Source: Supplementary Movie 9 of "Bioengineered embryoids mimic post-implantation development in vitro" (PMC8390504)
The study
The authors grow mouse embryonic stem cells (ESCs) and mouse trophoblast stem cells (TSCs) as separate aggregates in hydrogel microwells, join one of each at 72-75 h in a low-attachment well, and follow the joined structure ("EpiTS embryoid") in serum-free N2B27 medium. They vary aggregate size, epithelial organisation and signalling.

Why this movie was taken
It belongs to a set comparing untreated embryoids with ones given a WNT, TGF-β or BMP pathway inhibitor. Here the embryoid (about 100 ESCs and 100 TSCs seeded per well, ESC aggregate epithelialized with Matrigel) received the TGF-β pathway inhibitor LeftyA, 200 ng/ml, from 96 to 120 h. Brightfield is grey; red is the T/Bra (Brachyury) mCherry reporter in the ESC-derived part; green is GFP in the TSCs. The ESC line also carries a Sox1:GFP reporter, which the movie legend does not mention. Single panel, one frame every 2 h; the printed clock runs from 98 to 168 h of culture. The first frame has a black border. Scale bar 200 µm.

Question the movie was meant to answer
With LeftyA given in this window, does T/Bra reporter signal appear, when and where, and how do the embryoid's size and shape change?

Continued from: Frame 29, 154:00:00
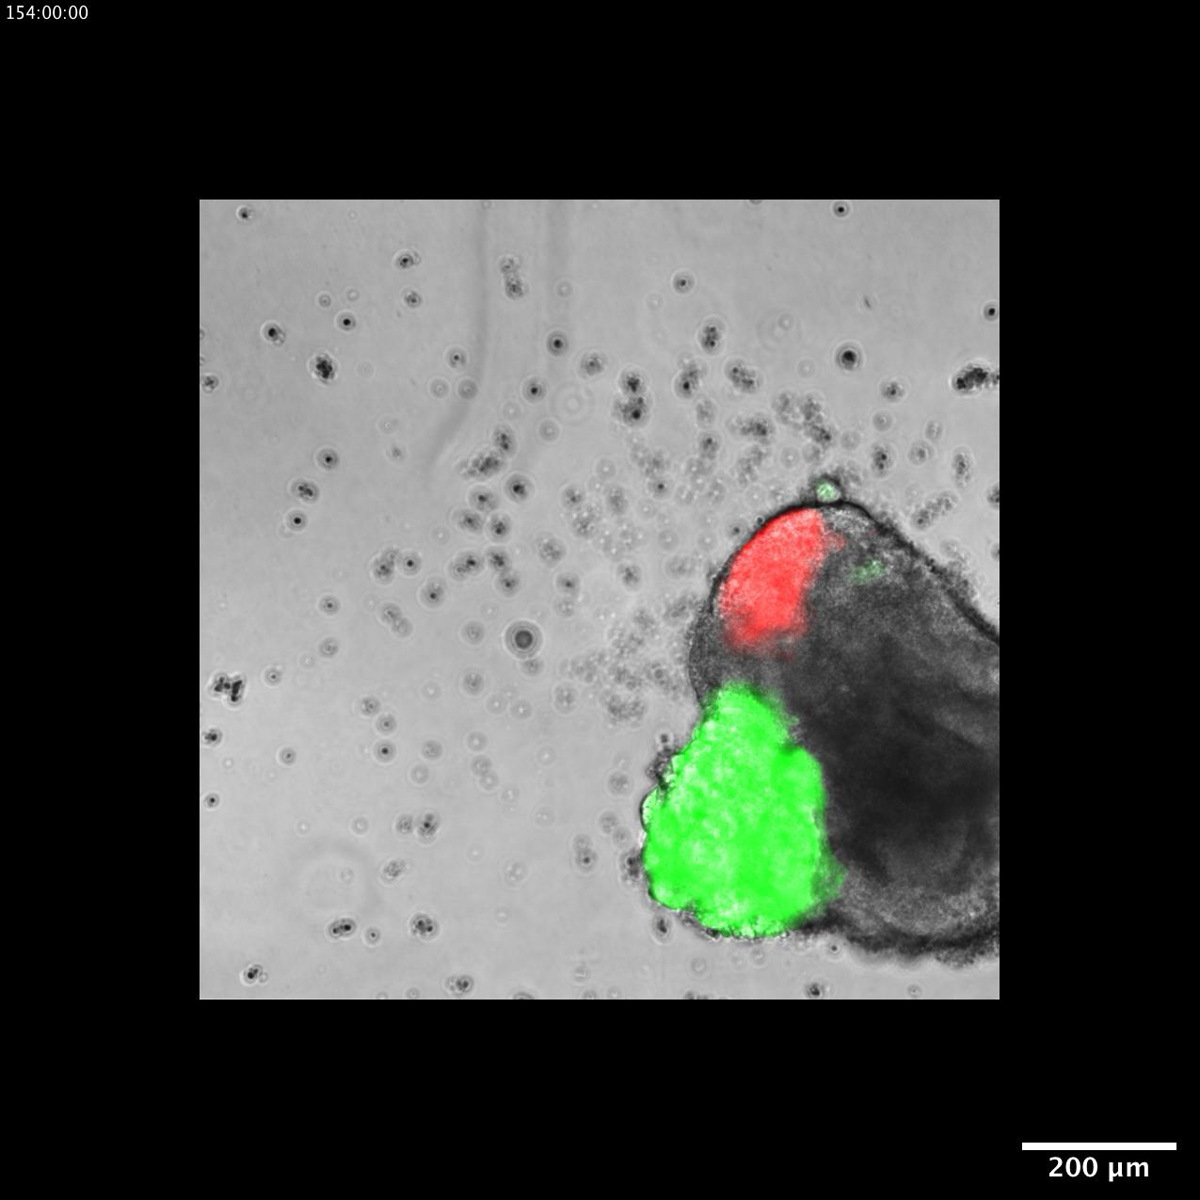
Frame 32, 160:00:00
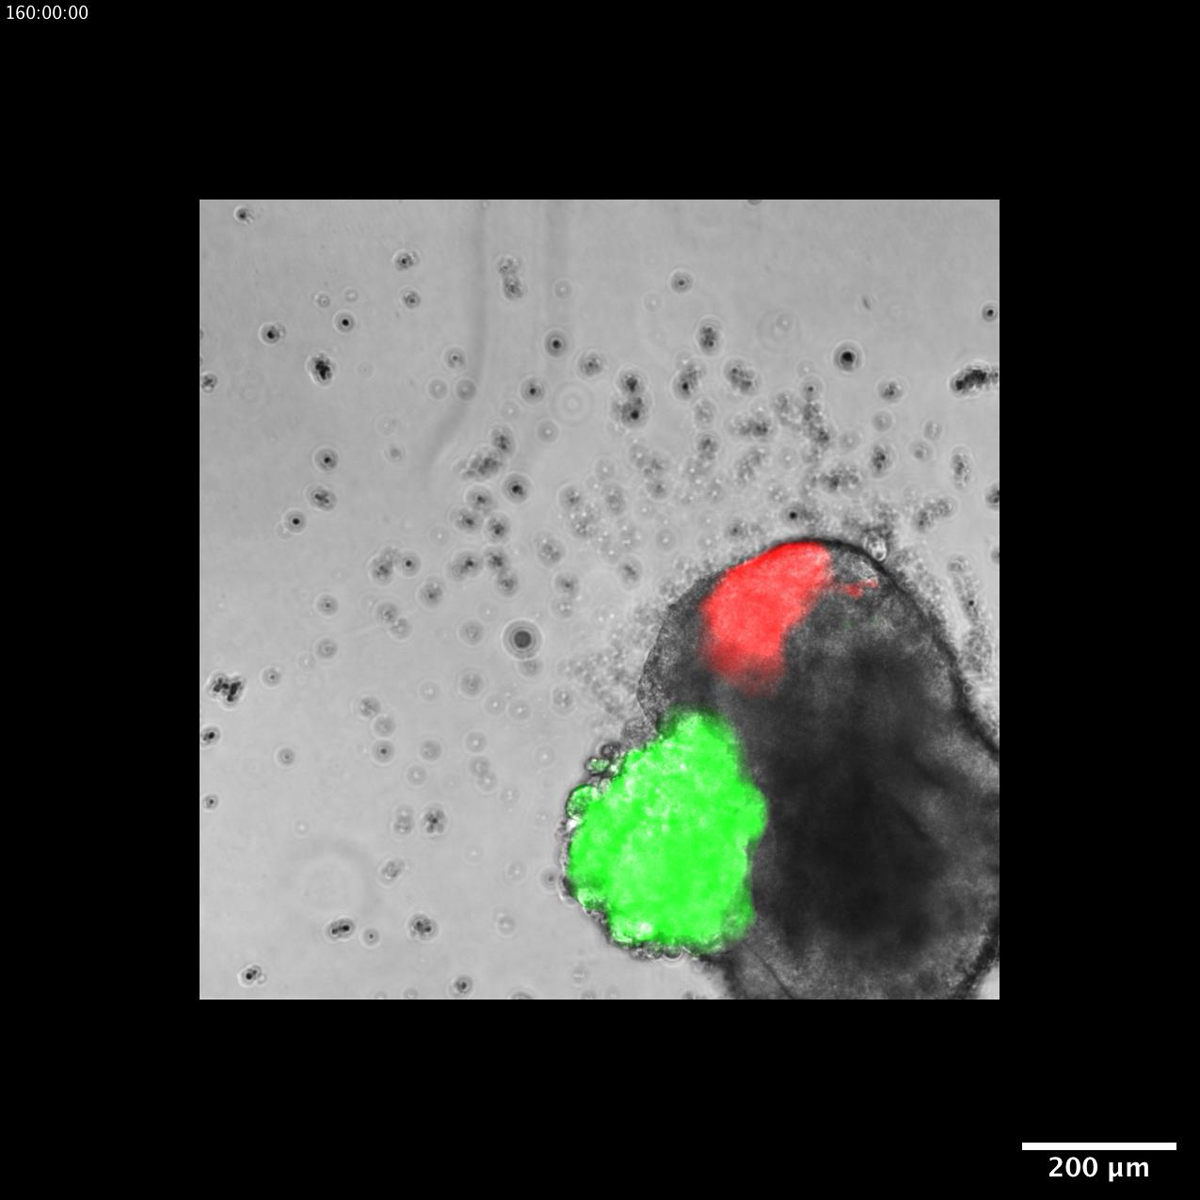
The ESC compartment's main T/Bra-positive domain enlarges steadily, by about a fifth in projected area between 154 and 160 h, so recruitment or proliferation at its edges probably continues at a modest pace. A separate T/Bra-positive spot appears in the pale tissue about 20 µm beyond the domain's end away from the TSCs at 158 h, in the same region as the speck at 150 h, and becomes a thin streak reaching back toward the domain by 160 h. Neighbours may be switching on the reporter, or a few T/Bra cells may be leaving the domain, as in mesoderm egress from the streak. The embryoid also turns by about 15°, so hidden cells could have come into view.

T/Bra-negative tissue between the domain and the outer flank broadens into a rounded bulge, through growth, reshaping or rotation.

The attached rounded cell or cluster loses its GFP by 156 h yet stays sharply visible at the rim, suggesting a dying TSC. More rounded cells protrude from the TSCs' free edge by 158 h, consistent with shedding, while the mass stays similar in size.

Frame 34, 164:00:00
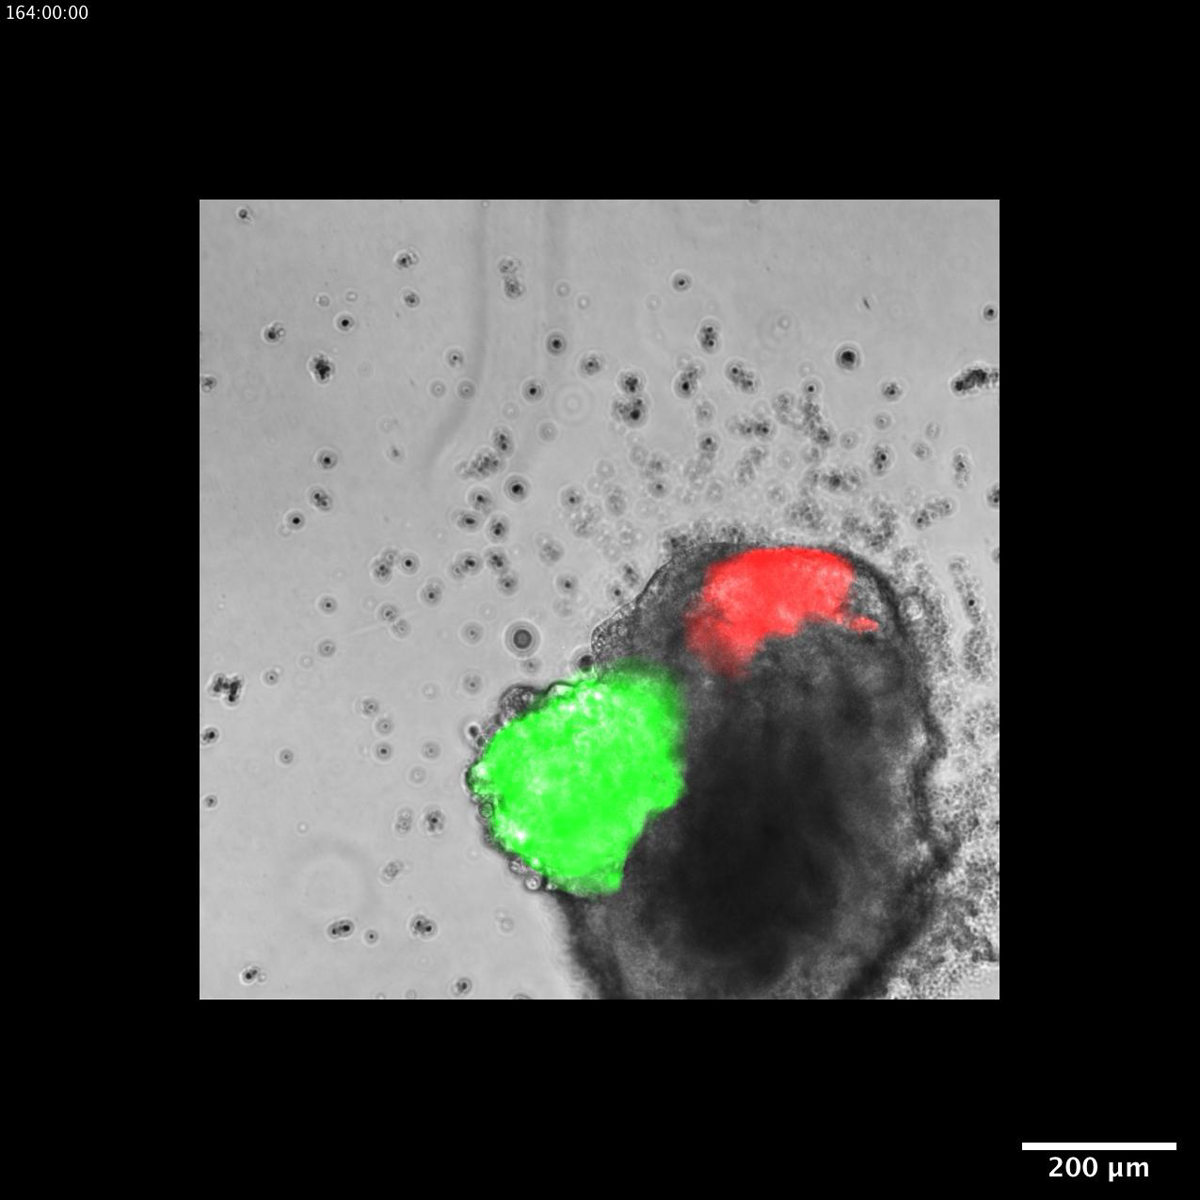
The ESC compartment's T/Bra-positive domain keeps growing slowly as one body, from about 22,000 to 25,500 µm² between 160 and 164 h, with no dispersal of cells from it. It now spans about 250 µm including its spur and turns by roughly 20° with the embryoid. The streak seen at 160 h becomes a short spur meeting the main domain by 164 h. Reporter accumulation in intervening cells, local cell rearrangement or the changed view could close the gap. This weakens the 160 h suggestion of mesoderm-like egress and favours extension of the domain at its end away from the TSCs.

At least 590 µm of the ESC part is now visible from the T/Bra end to where it leaves the field, against about 550 µm overall at 142 h. The compartment has probably lengthened since then, largely as T/Bra-negative tissue, though orientation affects this estimate; it has also clearly widened. Its flank opposite the TSCs becomes wavy, perhaps through epithelial buckling or a new view. Dense debris along that flank suggests considerable cell shedding, but much may have been exposed as the embryoid moved off it. The TSC mass remains similar in size.

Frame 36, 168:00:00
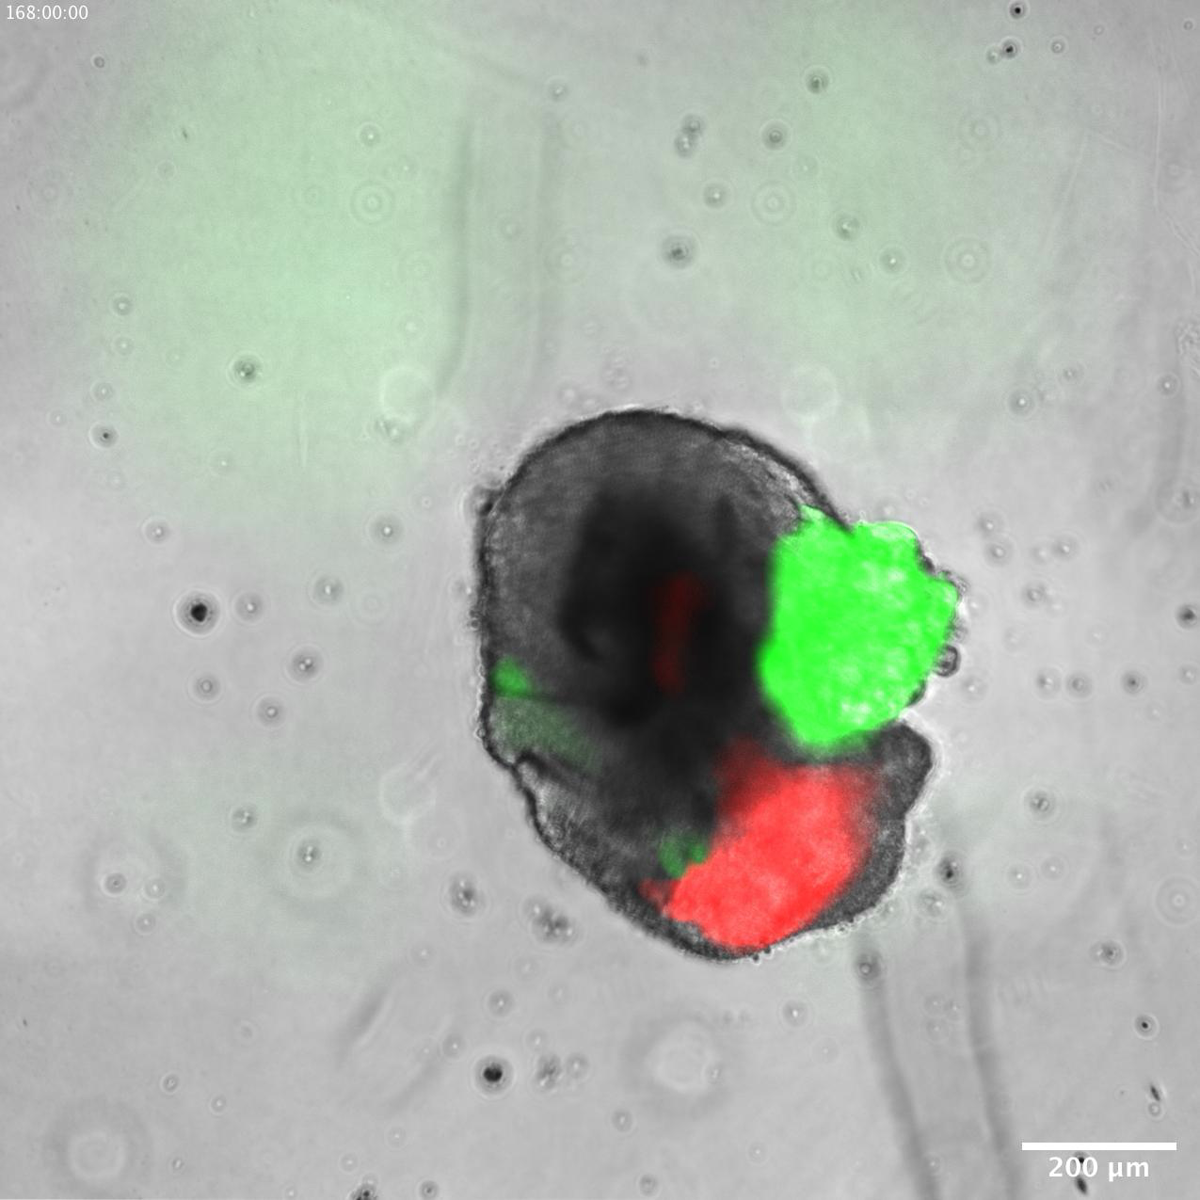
The ESC compartment ends with a polarized T/Bra domain that kept enlarging slowly but never spread across it, so lasting regional patterning followed the inhibitor window. The domain reaches about 27,500 µm² at 166 h. At 168 h it measures roughly 270 × 160 µm in its brightest part and occupies the tapered end, but this sudden further enlargement coincides with a half-turn and changed imaging.

A faint, separate T/Bra-positive strip, about 150 µm long, now lies over the dark core. It may mark internal mesoderm-like cells or local activation; sudden migration is unlikely, and earlier imaging could have missed it.

The whole ESC part is visible again at roughly 730 µm, against 550 µm at 142 h. Its projected area has doubled, and it has widened at least as much in proportion as it has lengthened, so this is overall growth with no gain in elongated shape. Its T/Bra-negative end remains broad, and a fold indents the flank opposite the TSCs. The TSC mass has not grown.

On that flank a compact GFP patch lies at the fold, with weaker diffuse signal beside it. The compact patch could be stray TSCs or Sox1 activation; the diffuse part coincides with raised background. Shed debris has largely gone, probably washed away.

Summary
The embryoid joins ESCs, modelling epiblast, to TSCs, modelling extraembryonic ectoderm. In the embryo, BMP, WNT and Nodal exchanged between these tissues help induce T/Bra where the primitive streak forms. During the labelled LeftyA exposure (to 120 h), the lineages kept separate bulk compartments and the ESC epithelium widened from about 280 to 320 µm without detectable T/Bra. At 122 h the reoriented embryoid revealed GFP-positive patches on the ESC part, probably stray TSCs. T/Bra appeared at 130 h in one focus near one end of the TSC boundary. The domain grew fast to roughly 115 × 200 µm by 144 h, paused until about 150 h, then enlarged slowly, by about 60% in area between 144 and 166 h, while staying in one region. The ESC compartment lengthened to about 550 µm at 142 h and 730 µm at 168 h and widened as much in proportion, tapering at the T/Bra end and folding along one flank, while the TSC mass did not grow. Loose cells gathered outside the epithelium and were largely lost around 120, 144 and 168 h, probably at medium changes.

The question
T/Bra signal does appear. It is absent through 122 h (and to 128 h), faint at 130 h, clear at 132 h, and persists to 168 h as a main domain at one ESC end near the TSCs. At 168 h this domain is roughly 270 × 160 µm in its brightest part, although rotation and altered imaging affect that size. The embryoid changes from a two-lobed body about 470 µm long (98 h) to a larger, asymmetric one about 750 µm long. The ESC part became relatively longer up to 142 h; afterwards it doubled in projected area without becoming more elongated in shape.

What this says about LeftyA is limited. The companion movies labelled Dkk1 and Noggin show this same embryoid frame for frame, so the inhibitor it received cannot be confirmed. Against untreated embryoids, T/Bra onset is not clearly late: one already has T/Bra at 123 h, the other shows faint internal signal from about 124 h and a bright domain only by 144 h. In that second one the ESC part grows to a similar size and shape, but T/Bra fills about a quarter of it at 144 and 166 h, against 13% here at 144 h and 18% at 168 h. A smaller T/Bra domain is therefore possible, but single embryoids cannot establish it. In gastruloids, an ALK4/5/7 inhibitor given before the WNT pulse delayed and lowered T/Bra without blocking elongation, whereas given from 48 to 72 h without that pulse it abolished both (PMC5702072).

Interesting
GFP-positive patches lie beside the T/Bra pole from the domain's onset (132, 144, 168 h), whereas most of the TSC boundary stays T/Bra-negative. Stray TSCs may provide a local cue, or may simply share that site. The proximity is clear but causation is speculative. Placing or ablating single TSCs on the ESC surface, with pSMAD1 and WNT reporters, would test it.

A separate T/Bra strip overlies the dark core at 168 h. It could be internal mesoderm-like or axial cells, or local activation. The longer copy of this recording, to 186 h, keeps signal over the core and later shows a faint T/Bra band joining it to the main domain, so it is not a one-frame artefact; the untreated embryoid also has internal T/Bra. Its depth and origin are unknown. Light-sheet tracking with Tbx6, Foxa2 and E-cadherin staining would distinguish these.

The ESC part enlarges greatly, much of it T/Bra-negative, while the TSC mass stalls and shrinks by about 15% in projected area from 142 to 166 h. The untreated embryoid's TSCs shrink similarly, so this is probably a culture property and not an inhibitor effect. TSCs may be differentiating, dying or lacking FGF support in N2B27. The size contrast is fairly certain; its cause is not. EdU, cleaved caspase-3, Cdx2/Elf5 staining and FGF4 addition would test it.

